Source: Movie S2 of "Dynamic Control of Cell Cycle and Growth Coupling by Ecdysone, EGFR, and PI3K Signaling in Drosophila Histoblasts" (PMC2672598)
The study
Histoblasts are the precursor cells of the adult fly's abdominal epidermis. They sit in small nests surrounded by larval epidermal cells, which they replace during metamorphosis. The authors combine live imaging of pupae with genetic clones to study how cell growth and cell division are controlled in histoblasts.

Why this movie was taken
It is part of the basic description of histoblast behaviour, here in the posterior dorsal nest of a living pupa at about 16-24 h after puparium formation. No mutation or treatment is mentioned. All cells express DE-Cadherin-GFP (green), an adhesion protein that marks cell outlines. White, red and blue outlines were drawn by the authors to follow one chosen cell and any descendants; they are not fluorescence. Single panel, confocal. The printed clock runs from 0 to 390 min over 40 frames, so about 10 min per frame. No scale bar is given.

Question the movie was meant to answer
How do the size and division of individual histoblasts behave over time at this stage, and how do cells across the nest compare?

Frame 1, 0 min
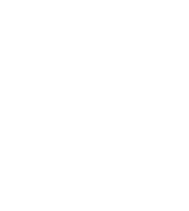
The abdominal epidermis is caught here midway through replacement: a nest of small, diploid histoblasts lies among giant, polyploid larval epidermal cells, both outlined by DE-Cadherin-GFP at their adherens junctions. From other work, histoblasts wait through larval life arrested in G2, growing without dividing. Ecdysone at pupariation then releases fast divisions that partition this stored mass. Later the cycle lengthens and the nest spreads as larval cells are extruded and die. The movie falls in this later period, so following one cell can show whether histoblasts now grow between divisions or keep getting smaller, and whether neighbours do so in step.

The nest already holds dozens of cells, each far smaller than the surrounding larval cells, consistent with earlier rounds of division. Apical areas differ severalfold between neighbours, so the cells are probably not all at the same cycle stage. Two especially broad, smooth-contoured cells in the nest interior may be rounding for mitosis, though a single frame without a DNA marker cannot confirm this. A narrow file of histoblasts reaches between two larval cells, suggesting that the nest is spreading along their borders. The tracked cell, of intermediate size and close to the larval boundary, is a single undivided cell.

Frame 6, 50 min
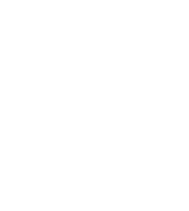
Histoblasts across the nest are dividing out of step, and the tracked cell now appears to be preparing to divide. Its apical outline shrank modestly and narrowed over the first 40 min, then expanded to a broad, smooth oval within the last 10 min. Biosynthesis could hardly add that much mass so fast, so this is probably mitotic rounding: actomyosin tension and osmotic swelling bring the cell body up to the apical surface. Slow growth before it could be hidden, because apical area is not volume.

The broad interior cells noted earlier lasted only tens of minutes before smaller profiles took their place, which supports the mitotic reading. In one interior cell, a straight new DE-Cadherin junction split a smooth outline by 40 min, most likely a new daughter-daughter interface.

Small histoblast outlines now also appear below the tracked cell, where larval signal dominated before, suggesting that the nest is spreading there, perhaps beneath a larval cell.

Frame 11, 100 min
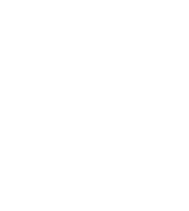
The tracked histoblast has divided, confirming that its earlier swelling was mitotic rounding. It was broadest and nearly circular at 60 min, its traced outline was pinched at the middle by 70 min, and two daughters were separate by 80 min. The furrow, presumably closed by a contractile actomyosin ring, cut across the long axis seen at 50 min, as expected if the spindle follows cell shape.

The daughters differ somewhat in apical area at 80 min but are equal by 90 min, so the division looks roughly symmetric, and they stay joined side by side in the epithelium. Together they lose about another quarter of their apical area by 100 min, when the pair covers only about a third of the mother's rounded peak and slightly less than she covered before rounding. Division does not destroy cytoplasm, so this loss is probably the end of rounding, as the cells deepen again. The useful test of growth is whether the daughters now enlarge gradually.

Most neighbours did not divide with it, supporting asynchrony. Below the pair, histoblast junctions have become clearer where larval signal lay, consistent with continued nest spreading.

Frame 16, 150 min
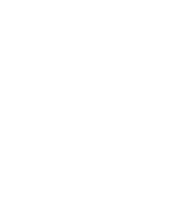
The two sisters are being squeezed and released by dividing neighbours, and they diverge in apical size without yet showing clear growth. The one facing the larval boundary narrows to a sliver at 110 min, half its area 10 min earlier, just as an adjoining histoblast swells broadly against it. It then recovers and by 150 min covers about twice its sister's area. The other widens slightly, then loses about a quarter of its area and becomes indented at 140 min, as a second neighbour swells into a circle and presses on it. Both neighbours are probably rounding for mitosis. The sisters' combined area at 150 min is about half again that at 100 min, but only about a tenth above that just after birth, so most of the gain may be recovery from compression, with slow growth possible beneath it. Neither is rounded for another division 70 min after separating.

Other divisions remain out of step. A circular histoblast beside the pair at 120 min gives way to smaller profiles at 130 min, and an interior one, broad and circular by 130 min, is replaced by smaller profiles by 140 min.

At the lower margin, the hazy larval signal retreated as histoblast junctions emerged, first faint, then a connected network reaching the next larval cell. Histoblasts have probably replaced a thinning larval cell there, perhaps after advancing beneath it; its actual extrusion is not resolved.

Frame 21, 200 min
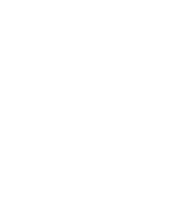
The smaller sister histoblast now expands, but in jumps rather than steadily, and its first gain coincides with a neighbour's division. The histoblast that had pressed on it is still broad at 150 min and is replaced by small profiles by 160 min. Over that same 10 min both sisters widen and their combined area rises by about a quarter, as expected if the neighbour's pressure was relieved.

After that the pair mainly trades space. Their combined area stays nearly flat from 160 to 200 min, while the smaller sister dips at 180 min and then ends at twice its 150 min area. Its boundary-side sister stays broad until 190 min, then flattens into a narrower strip as the two slide into an oblique arrangement. Their size ranking has reversed, so the difference at 150 min did not mark a lasting asymmetric fate. Slow growth may continue underneath, but redistribution across their shared junction explains most of the later change. Neither has divided 120 min after separating.

Mitosis continues out of step elsewhere. An interior cell is a large, smooth circle at 180 min and smaller cells occupy its place by 190 min, indicating rapid rounding and division.

Larval edges recede at the upper margin and lower left, and histoblasts extend into the gap between two upper larval cells, consistent with further nest spreading.

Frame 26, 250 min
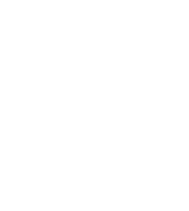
The sister histoblasts now enlarge together, the clearest sign so far of growth between divisions. One shrinks by about a quarter at 220 min while the other widens a little, but both expand afterwards and end nearly equal at 250 min. Their combined area rises by nearly half in this interval, and each sister now covers about as much apical area as their mother did before she rounded. Redistribution across their shared junction cannot explain this joint gain, although cell flattening or pull from the margin could still contribute. Neither rounds 170 min after separation, consistent with a cycle long enough to regain mass.

The adjoining larval cell narrows markedly, and its signal condenses into an intense patch from 230 min. It is probably constricting before extrusion, though a planar view cannot show it leaving. Histoblasts fill the vacated ground, and the sisters' shared junction swings from parallel to the larval edge to crossing toward it, suggesting local rearrangement as space opens.

Elsewhere, a histoblast near the upper larval border and another on the far side of the nest are large and smooth at 230 min, and both lose that outline by 240 min, probably further out-of-step mitoses.

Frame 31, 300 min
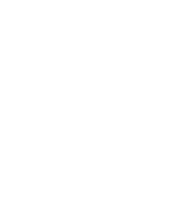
The larval cell beside the sisters is collapsing, which strengthens the earlier reading of constriction before removal. Its last extension along the nest edge retracts between 260 and 280 min, and by 300 min it is a compact, intensely labelled sphere, separate from the remaining larval cell, with small fragments nearby. In other work, larval cells constrict apically, leave the epithelium and die (PMC3314956), and hemocytes engulf them (PMC8967408); neither exit nor engulfment is resolved here. Histoblast junctions now surround the sphere, so the nest is probably joining the histoblasts beyond this former barrier.

Inside the nest, a small, intensely labelled ring, much smaller than a histoblast outline, appears by 280 min and is still there at 300 min. It may be a cell constricting out of the sheet or a piece of a dying cell; nothing here reports death.

The sisters do not keep enlarging. They hold similar areas until 290 min, then one loses about a quarter of its area and its outline buckles while the other stays broad. Such abrupt loss suggests mechanical deformation, so apical area only loosely reports growth. Neither has divided 220 min after separating, far longer than mitosis itself takes.

A histoblast in the lower nest rounds at 260 min and smaller profiles replace it by 270 min, probably another asynchronous division.

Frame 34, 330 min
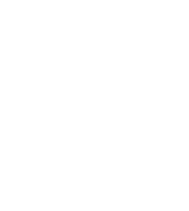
The sisters trade apical area rather than grow together. The buckled sister re-expands into a smooth, elongated cell from 310 min, while the other narrows by 330 min, leaving their combined area roughly unchanged. Its quick recovery supports the mechanical reading of the earlier collapse. Neither has divided 250 min after separating.

Their neighbours still cycle out of step. An interior histoblast is a large circle at 310 min and has lost that outline by 320 min. Another just beyond the sisters is a large oval at 320 min and is replaced by two small, stacked profiles at 330 min, probably a division. A third nearby becomes circular by 330 min, perhaps entering mitosis.

The larval sphere dims, shrinks and shifts away from the sisters, while its fragments disappear. It is probably a corpse sinking below the junctional plane or being carried and digested by a phagocyte, though no hemocyte is visible. The large larval cell below it draws back: its arm turns hazy and punctate, but its core stays intensely labelled. It is therefore retracting from its edge inward rather than fading evenly, which suits constriction, though a focal shift of the arm remains possible. Toward the upper margin, a larval remnant fades as histoblast junctions close around it, extending replacement.

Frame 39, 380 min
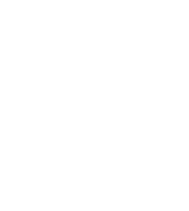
One sister has now completed its own cell cycle while the other has not, so even cells born together divide out of step. The slender sister swells into a broad, smooth oval by 350 min, pinches at the middle at 360 min and is two cells by 370 min. Its division follows the first by about 290 min, close to the average of about 4.5 h measured in this expansion phase in other work (PMC8967408), with rounding and cleavage taking only the last 20-30 min. The furrow again cuts across the earlier long axis. Its daughters differ in apical area, which may not reflect unequal volume.

The undivided sister is squeezed by this mitosis. It widens at 340 min, loses about a quarter of its area at 350 min as its neighbour rounds, then springs back at 360 min as the neighbour cleaves, and holds that larger area. While rounding proceeds the pair's combined area barely changes, so one sister gains what the other gives up. The undivided sister remains angular, so mitosis is not evident.

The large larval cell below recedes and dims, and histoblast junctions replace its arm, supporting progressive removal over a simple focal shift. The sphere reaches the edge of the field at 360 min; from 370 min only a much smaller, dim round body is seen near there, perhaps its remnant. Near the lower margin, another histoblast is large and circular at 380 min, probably entering mitosis.

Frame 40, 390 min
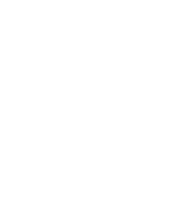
The newly born daughters remain small while their undivided aunt stays in interphase, or is only approaching division, 310 min after separating from her sister. The larger daughter flattens into a strip and loses about a third of its apical area since 380 min, returning to the size it had at birth at 370 min, while the smaller one changes little. Their wide inequality at 380 min was therefore mostly a brief swing in apical area, probably mechanical, and a smaller difference remains. Together they now cover about as much as the previous pair did 10-20 min after its birth. The aunt keeps her gained area, widens slightly and softens in contour, but she remains elongated, without a convincing mitotic circle.

Near the lower margin, smaller profiles replace the circular histoblast seen at 380 min, supporting its reading as another rapid, asynchronous division.

Overall, this lineage regains apical area between divisions separated by almost five hours, unlike purely reductive cleavage. This suggests growth coupled loosely to division, with each cell on its own schedule, although area cannot measure mass and larval-cell removal also gives cells room to spread.

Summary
Histoblasts build the adult epidermis by dividing, spreading and replacing larval cells. At 0 min a nest of small histoblasts is hemmed in by giant larval cells; by 390 min histoblast junctions cover most of the field. The tracked cell rounds at 50-60 min, cleaves at about 70 min and is two cells by 80 min. The daughters' combined apical area falls by a quarter to 100 min, fluctuates as neighbours round and divide, and by 250 min is about twice that at birth and 2.6 times that at 100 min. Each sister then covers about as much as their mother did before rounding. One sister rounds at 350 min, squeezing the other, and is two cells by 370 min, about 290 min after the first division; the other is undivided at 390 min. Elsewhere, probable mitoses appear at scattered times and places.

Larval cells recede in parallel. One beside the sisters narrows by 250 min and becomes a compact sphere by 300 min, which dims, shrinks and reaches the edge of the field at 360 min; only a small dim body is seen near there afterwards. A larger larval cell below it retracts and fades. They are probably dying, but extrusion and engulfment are not resolved.

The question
The movie answers this partly. Histoblasts regain apical area between divisions instead of only getting smaller: the sisters, small at 100 min, recover their mother's pre-mitotic area by 250 min, and the new daughters at 390 min are about as small as the previous pair was. This fits growth coupled to division over a cycle of nearly five hours, close to the average of about 4.5 h reported for this phase (PMC8967408). Asynchrony is clearer: neighbours round at different times, and at 370-390 min one sister has divided while the other has not. However, only one lineage is traced, with one complete interval. Apical area also changes with rounding, neighbour pressure and newly vacated space, and cells at the nest edge can be broader than central ones, perhaps through forces from larval cells (PMC8967408). Volume growth is therefore inferred, not measured.

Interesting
1. A cluster of very small, cadherin-rich profiles persists in the nest interior from 50 min to the end, becoming tighter while ordinary histoblasts divide around it. A small, intensely labelled ring appears near it at 280-300 min. The cluster could be constricting or delaminating cells, or sensory precursors. Confidence is good that the cluster persists but low for its identity. Imaging it with myosin, caspase and neuralized reporters would separate these.

2. Histoblast junctions emerge within fading larval signal at the lower margin between 50 and 150 min. Histoblasts may advance beneath larval cells before these leave, or larval cells may spread over them; larval cells are known to extend apical protrusions on top of their neighbours (PMC3314956). Confidence is moderate to low, since focal change could mimic this. Cross-sections with separately labelled histoblast and larval membranes would test it.

3. Both traced divisions cut across the mother's earlier long axis (70 and 360 min). Cell shape or tissue tension may orient spindles and help direct nest spreading. Confidence is moderate for the geometry, but with two divisions the rule is unproven. Spindle imaging in many cells, with laser cuts to alter tension, would test it.

